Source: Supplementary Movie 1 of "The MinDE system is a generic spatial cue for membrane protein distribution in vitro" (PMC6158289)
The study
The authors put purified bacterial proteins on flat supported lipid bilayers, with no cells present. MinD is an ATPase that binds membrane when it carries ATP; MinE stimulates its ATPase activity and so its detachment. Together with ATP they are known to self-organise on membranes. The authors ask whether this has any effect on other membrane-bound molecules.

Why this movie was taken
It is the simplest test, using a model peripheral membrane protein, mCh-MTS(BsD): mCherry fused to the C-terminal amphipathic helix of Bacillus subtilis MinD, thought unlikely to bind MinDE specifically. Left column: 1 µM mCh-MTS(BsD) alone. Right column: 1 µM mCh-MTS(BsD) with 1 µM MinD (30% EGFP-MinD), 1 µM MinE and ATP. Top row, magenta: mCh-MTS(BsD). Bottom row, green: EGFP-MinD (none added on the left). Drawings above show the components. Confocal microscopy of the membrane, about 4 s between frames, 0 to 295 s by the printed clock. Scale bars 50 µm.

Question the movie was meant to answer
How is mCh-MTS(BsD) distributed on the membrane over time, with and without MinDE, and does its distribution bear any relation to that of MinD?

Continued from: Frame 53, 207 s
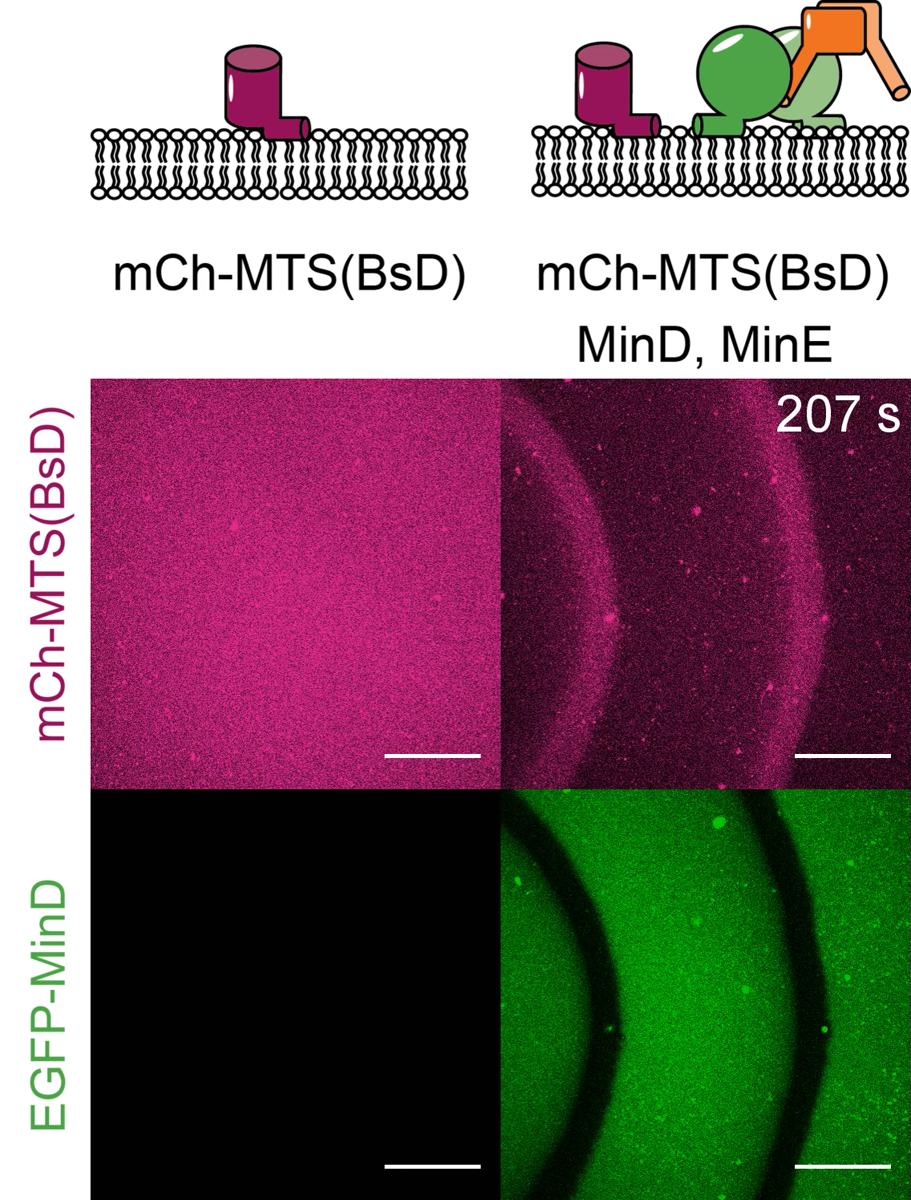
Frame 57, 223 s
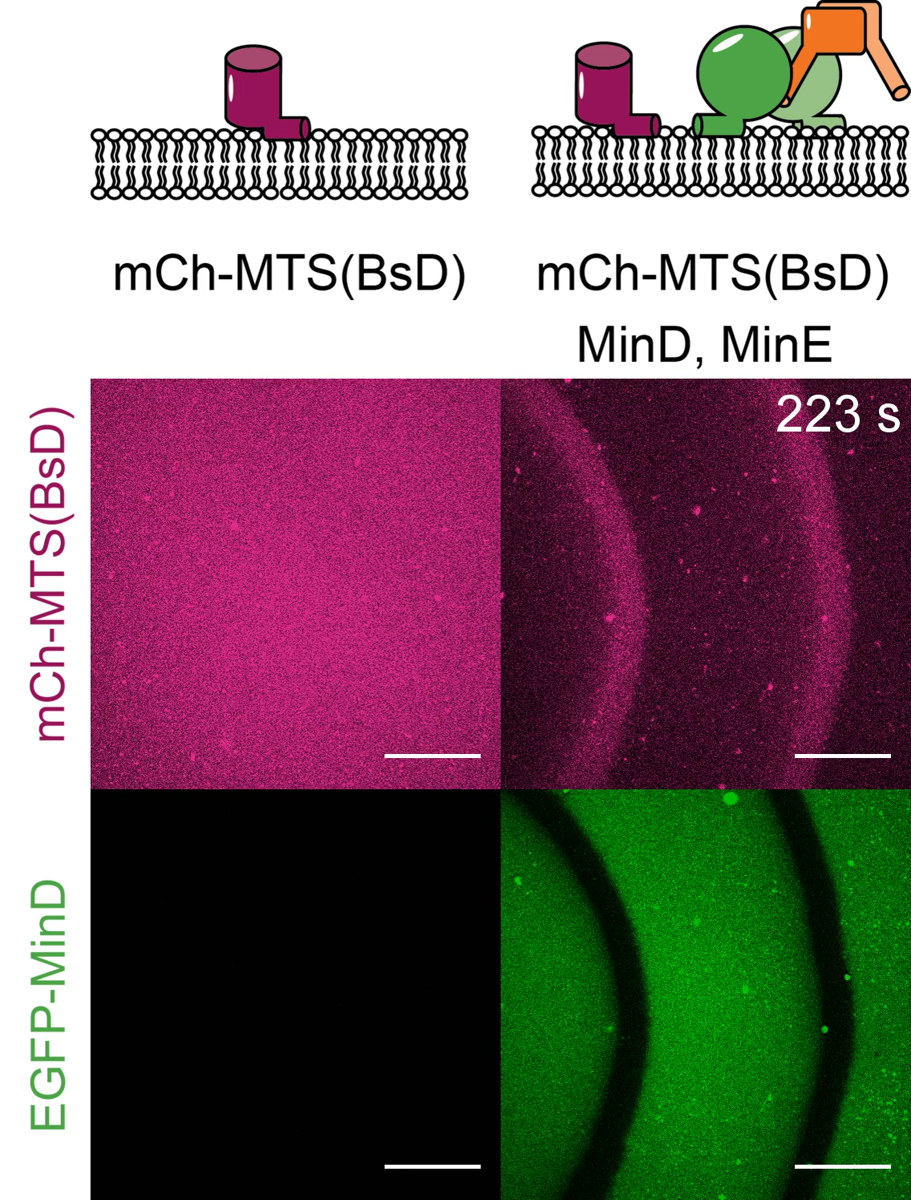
MinDE runs on without a change of pace. MinD is released over another 13-15 µm at both edges in 16 s and rebinds behind them at a matching rate. The small bulge left by early release on the inner edge is now gone, so the wave front heals within about 20 s, probably because release along the rest of the edge catches up with the site.

At that site, EGFP-MinD returns around the fixed spot by 219-223 s while the mCh-MTS(BsD) layer thins there. The same return was seen at 95-103 s, so rebinding repeats about 120 s later, as release did. mCh-MTS(BsD) still tracks both gaps, and its layer without MinDE stays even.

A barely visible MinD-poor speck may be opening about 12 µm ahead of the outer edge, near where a patch lay at 103 s, but it is too small to count yet.

The round EGFP-MinD body drifts about 14 µm along the band, still bright and probably outside the cycle.

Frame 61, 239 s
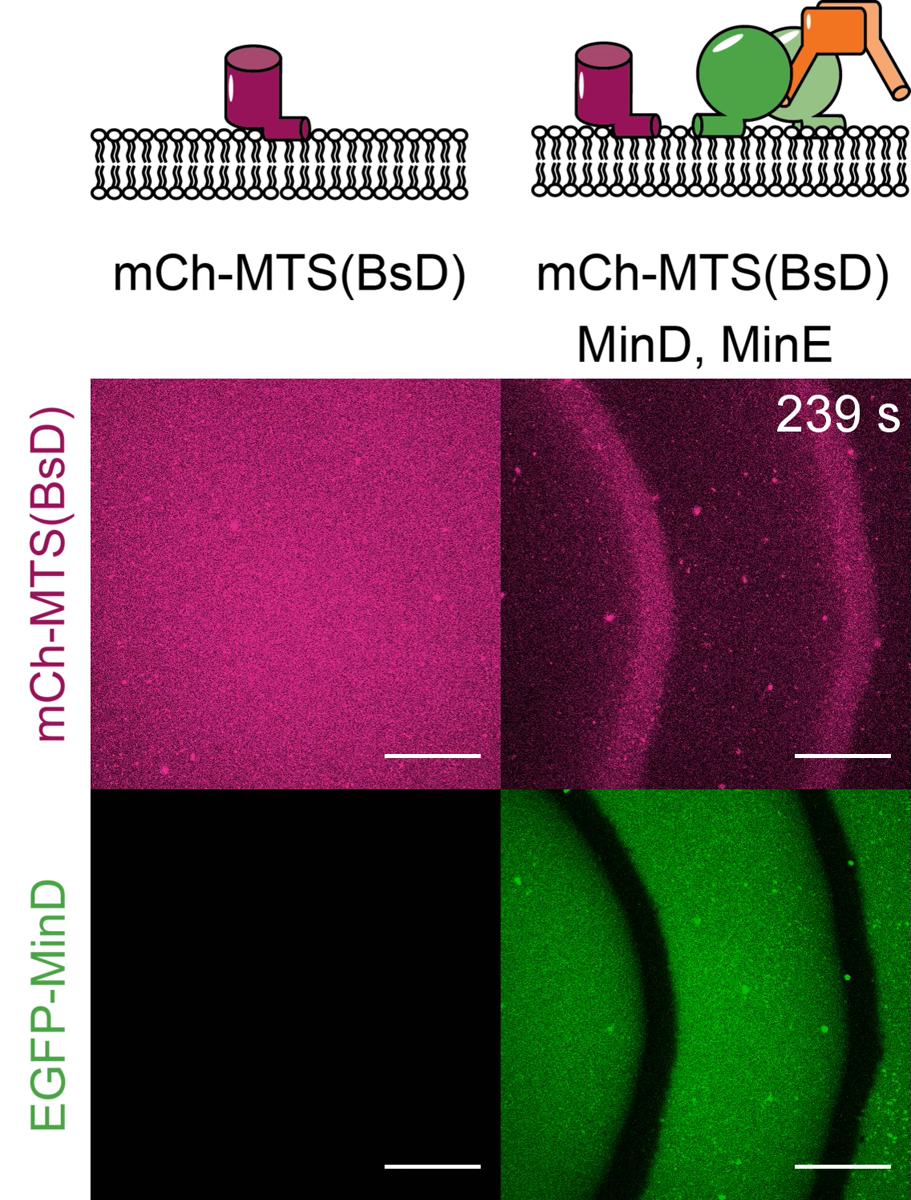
MinD is released early again at the site that opened one cycle ago, so the faint speck of 223 s was real. The MinD-poor patch grows through 227 and 231 s and joins the outer release edge at about 235 s, leaving a bulge at 239 s beside a fixed spot bright in mCh-MTS(BsD). The same merger came by 115 s, about 120 s earlier. A second site thus repeats with nearly the wave's period, supporting a lasting cluster or membrane defect that hastens MinD detachment locally.

Elsewhere, both release edges advance about 13–14 µm in 16 s and stay about 107 µm apart. MinD returns around the fixed spot at the rear of the outer gap, also one cycle after it last did so. mCh-MTS(BsD) follows both gaps, including the bulge, while its layer without MinDE stays even.

The round EGFP-MinD body drifts out of view along the band by 239 s, still without wave-driven dissolution.

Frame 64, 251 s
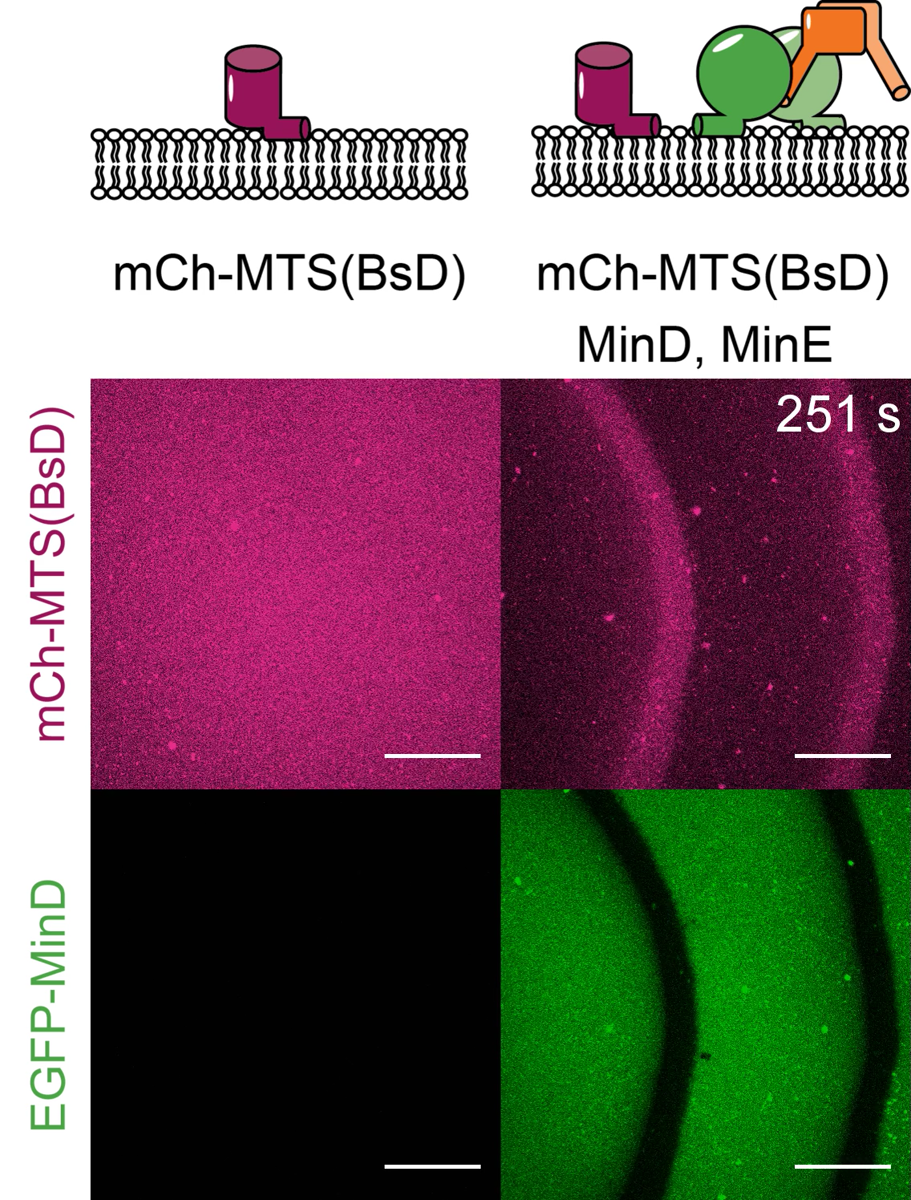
MinD is released early at a third site that acts again after about one wave period. A small MinD-poor patch is just detectable at 243 s, roughly 13 µm ahead of the inner release edge. It darkens but stays small, and lies about 6 µm ahead at 251 s. The edge has not reached it yet. A patch at apparently the same site opened at 119 s, so this again fits a period near 124 s. An mCh-MTS(BsD) spot is now evident there, consistent with a lasting cluster or membrane defect. An even fainter speck at 251 s, beside a bright mCh-MTS(BsD) spot farther along the edge, may be the companion site seen at 131 s, but is too weak to count.

On the outer edge, the bulge flattens as neighbouring membrane releases MinD, so the front is healing again. Both edges advance about 10 µm in 12 s, roughly 105 µm apart. mCh-MTS(BsD) tracks both gaps, while its layer without MinDE stays even.

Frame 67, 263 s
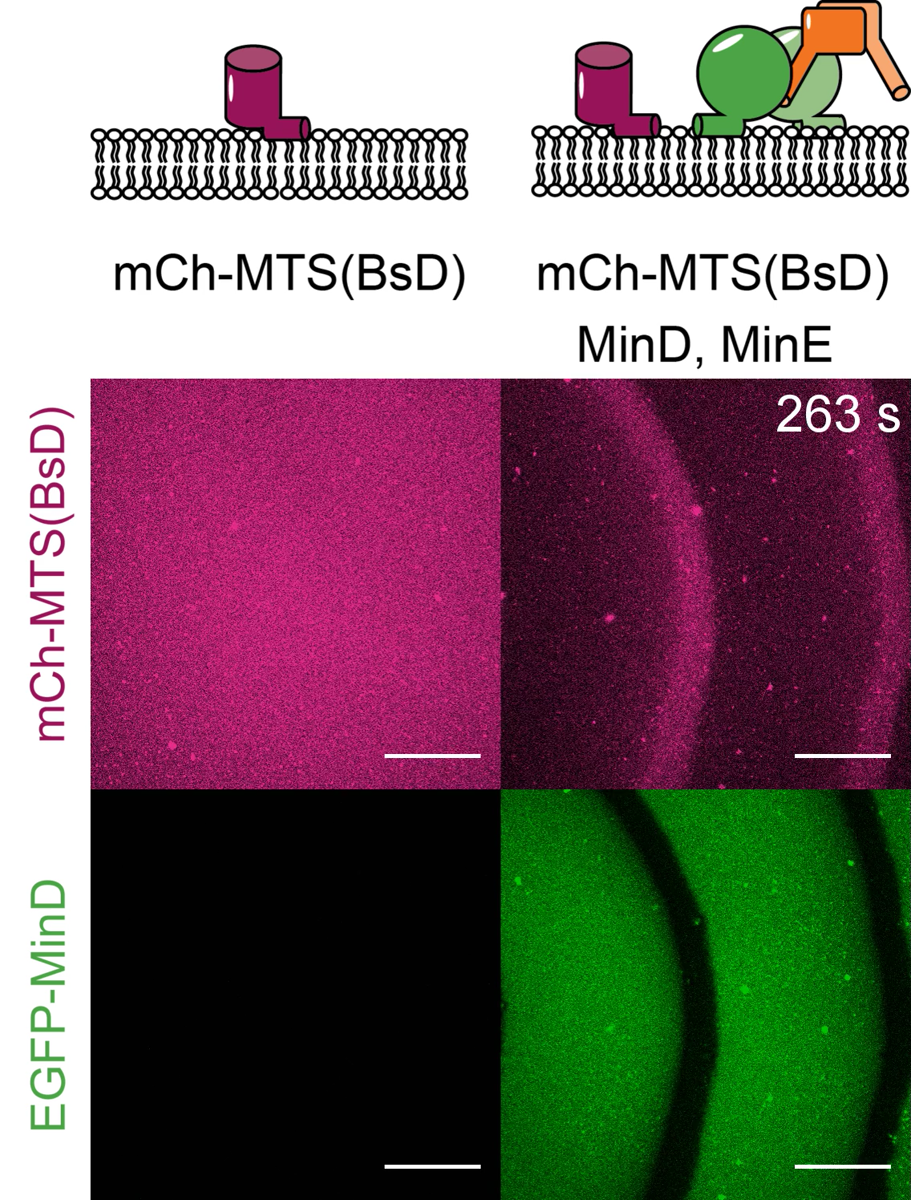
MinD is released early again at the companion site, so the speck too weak to count at 251 s was real. By 255 s a small MinD-poor patch surrounds the fixed spot bright in mCh-MTS(BsD), 124 s after one opened there at 131 s. The release edge engulfs it by about 259 s, and the spot keeps some EGFP-MinD as MinD clears around it. The other patch also merges, at about 255-259 s, and its bulge has nearly flattened by 263 s. Each site thus keeps its own timing relative to the wave, as expected of lasting local clusters or defects.

At 259-263 s, a tiny MinD-poor notch appears at the concave-side border of the view, about 124 s after the fourth zone entered. It coincides with a bright mCh-MTS(BsD) spot, so it could be early release just ahead of a fifth zone or that zone's leading edge.

The inner release edge advances about 11 µm in 12 s, while the outer one begins to leave the view. mCh-MTS(BsD) follows both gaps; its layer without MinDE stays even.

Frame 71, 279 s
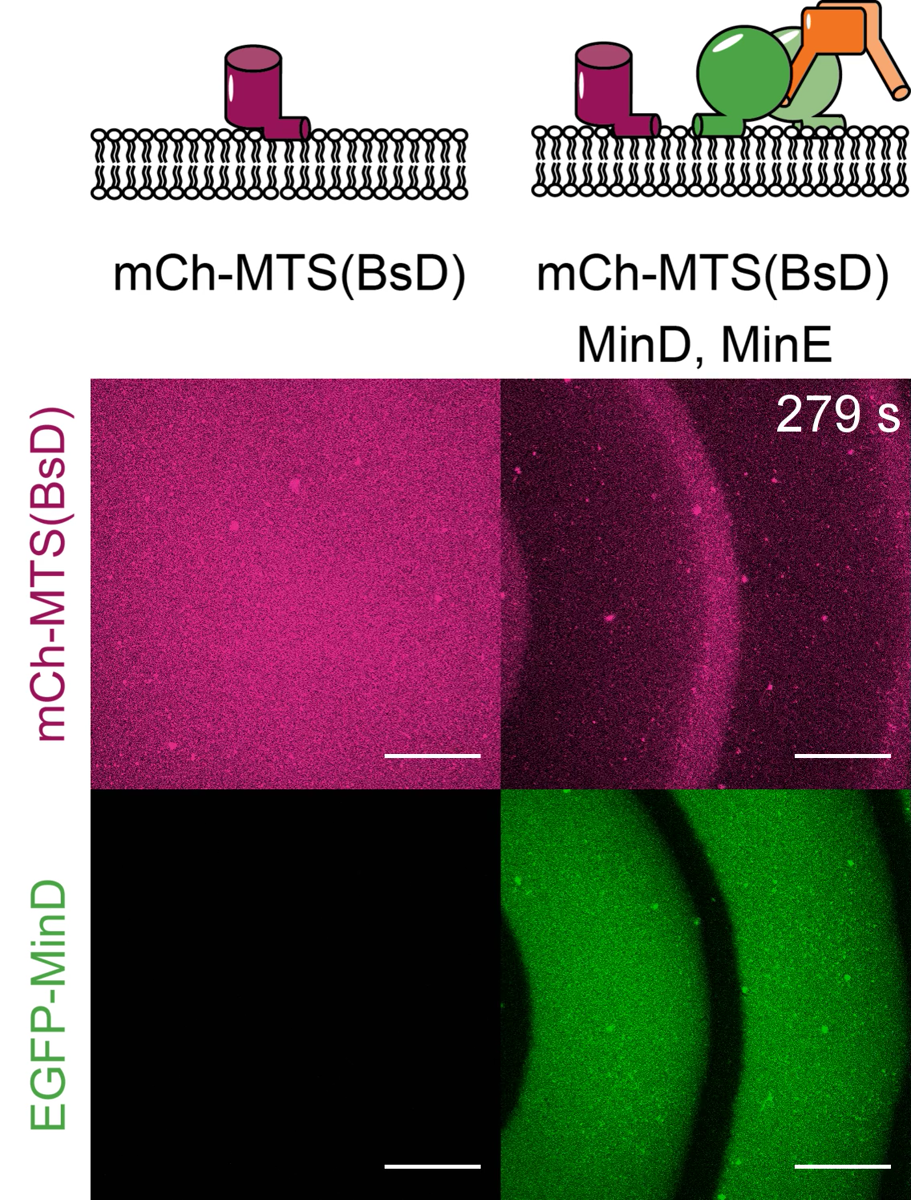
MinDE begins a fifth release cycle, on the schedule set by the earlier waves. MinD leaves a small irregular patch around the fixed spot at the concave border by 267 s, and by 271 s this has become a smooth, broad release zone. The notch seen at 263 s was therefore probably early release just ahead of the new wave, as at the start of the third and fourth zones. The zone's edge advances about 1 µm/s to reach some 16 µm into view, about 110 µm behind the next edge. The fourth edge passed comparable depths 120–125 s earlier, so the period has held for another cycle.

mCh-MTS(BsD) fills the fifth zone up to the same boundary, still faintly, with no MinD rebinding visible there yet. Its layer without MinDE stays even.

The fourth edge now reaches a fixed spot rich in both proteins without early release around it. This is probably the spot the third edge reached near 159 s, so failure to hasten release also looks like a lasting local property.

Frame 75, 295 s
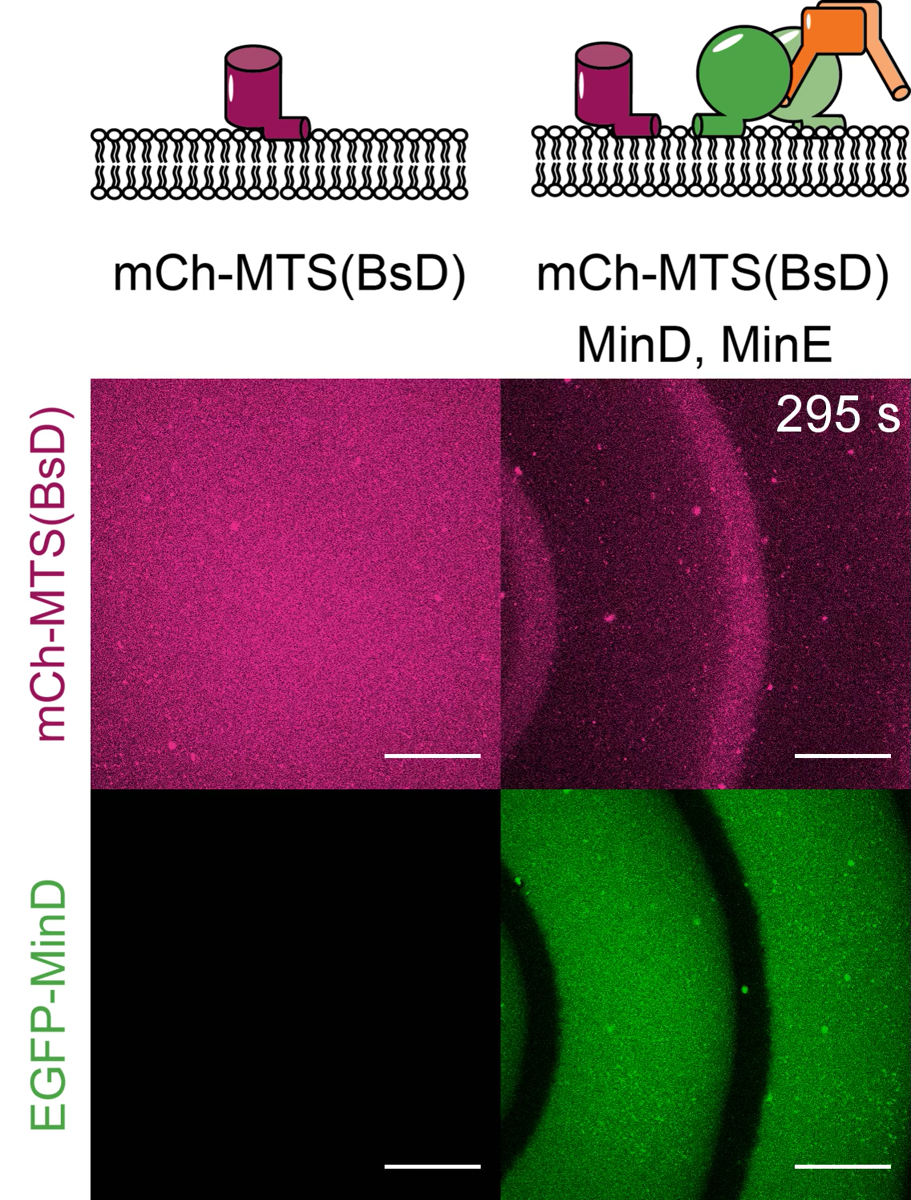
MinD is rebinding behind the fifth release edge, so a third successive wave has repeated the full cycle on the same membrane. EGFP-MinD reappears on the concave side at about 287 s, 20–24 s after release entered the view and 120–124 s after the fourth wave's rebinding. Both release edges advance 13–16 µm in 16 s, about 109 µm apart. mCh-MTS(BsD) fills the fifth gap and begins to thin where MinD returns, while its layer without MinDE stays even.

Early MinD release also recurs around the fixed spot at the fifth edge by 291–295 s, about 120 s after its last occurrence. The spot at the fourth edge again keeps both proteins without hastening release.

mCh-MTS(BsD) thus follows the inverse of MinD throughout, and only with MinDE. Without a known binding partner, it is probably excluded by MinDE occupying membrane. Whether bound molecules are pushed aside or detach and cannot rebind remains open.

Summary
MinD-ATP binds the bilayer and recruits more MinD and MinE; MinE then stimulates hydrolysis and MinD detaches. That mechanism is known from other work [PMC8155659], and MinE is not labelled here. At 0 s MinDE has already organised into a wave train. MinD leaves at a sharp, convex edge moving outward at about 0.8–1 µm/s and rebinds along a graded edge, leaving MinD-poor bands about 20 µm wide and 100–110 µm apart. Each site is MinD-poor for about 20–25 s in a cycle of about 120–125 s; MinD then keeps building up slowly for about another minute. New release zones begin near 15–23, 135–139 and 259–267 s, and rebinding closes them from about 40, 163 and 287 s, so the cycle stays steady. mCh-MTS(BsD) starts to fill each gap within a few seconds of MinD leaving, reaches its plateau after about 10–14 s and thins as MinD returns. Without MinDE it forms a nearly even, static layer, apart from a few small spots that appear over time. Fixed spots keep protein through the waves, and some release surrounding MinD early.

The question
The movie answers this clearly. Alone, mCh-MTS(BsD) is nearly uniform throughout (0–295 s). With MinDE, it forms moving bands that match the MinD-poor gaps and is sparse where MinD is dense, as at 0, 67, 147, 223 and 295 s. Release and filling in new zones (139–159 s, 267–279 s), then rebinding and thinning (163–175 s, 287–295 s), show the inverse relation repeating on the same membrane. Steric exclusion by MinDE is the likeliest explanation; other work describes MinDE as a propagating barrier that exerts steric pressure on membrane proteins [PMC9262947]. The movie does not show whether mCh-MTS(BsD) is moved laterally or exchanges with solution, nor whether a continuing ATPase cycle is required, rather than simply membrane-bound MinDE.

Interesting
1. Early-release sites recur with the wave. MinD clears ahead of the edge at the same sites near 67 and 191 s, at 103–115 and 223–235 s, and, at a neighbouring pair, three times: 0–11, 119–131 and 243–259 s. All surround mCh-MTS(BsD) spots, but some spots brighten only as MinD leaves, so their brightness may be partly a consequence. Recurrence is near certain; clusters or defects shortening the cycle is a guess. Label lipid and MinE, and make patterned defects.

2. mCh-MTS(BsD) in the gaps looks about a quarter dimmer than without MinDE, even once the gaps have filled and uneven illumination is allowed for. If display settings match, MinDE lowers total membrane binding instead of only crowding molecules into gaps. Confidence is low: both signals with MinDE also drop together by roughly 10–15% between 47 and 51 s, probably from focus or detection. Calibrate density, then compare this anchor with a permanently anchored protein and measure exchange by single-molecule tracking or bleaching.

3. A round EGFP-MinD body, visible from about 27 s, drifts along the bands, blurs and sharpens repeatedly, and stays bright as a gap passes (147–175 s), without an obvious mCh-MTS(BsD) counterpart. It probably holds aggregated MinD outside the cycle; I am moderately sure. Z-stacks would show whether it touches membrane; bleaching and centrifuging MinD beforehand would test exchange and aggregation.

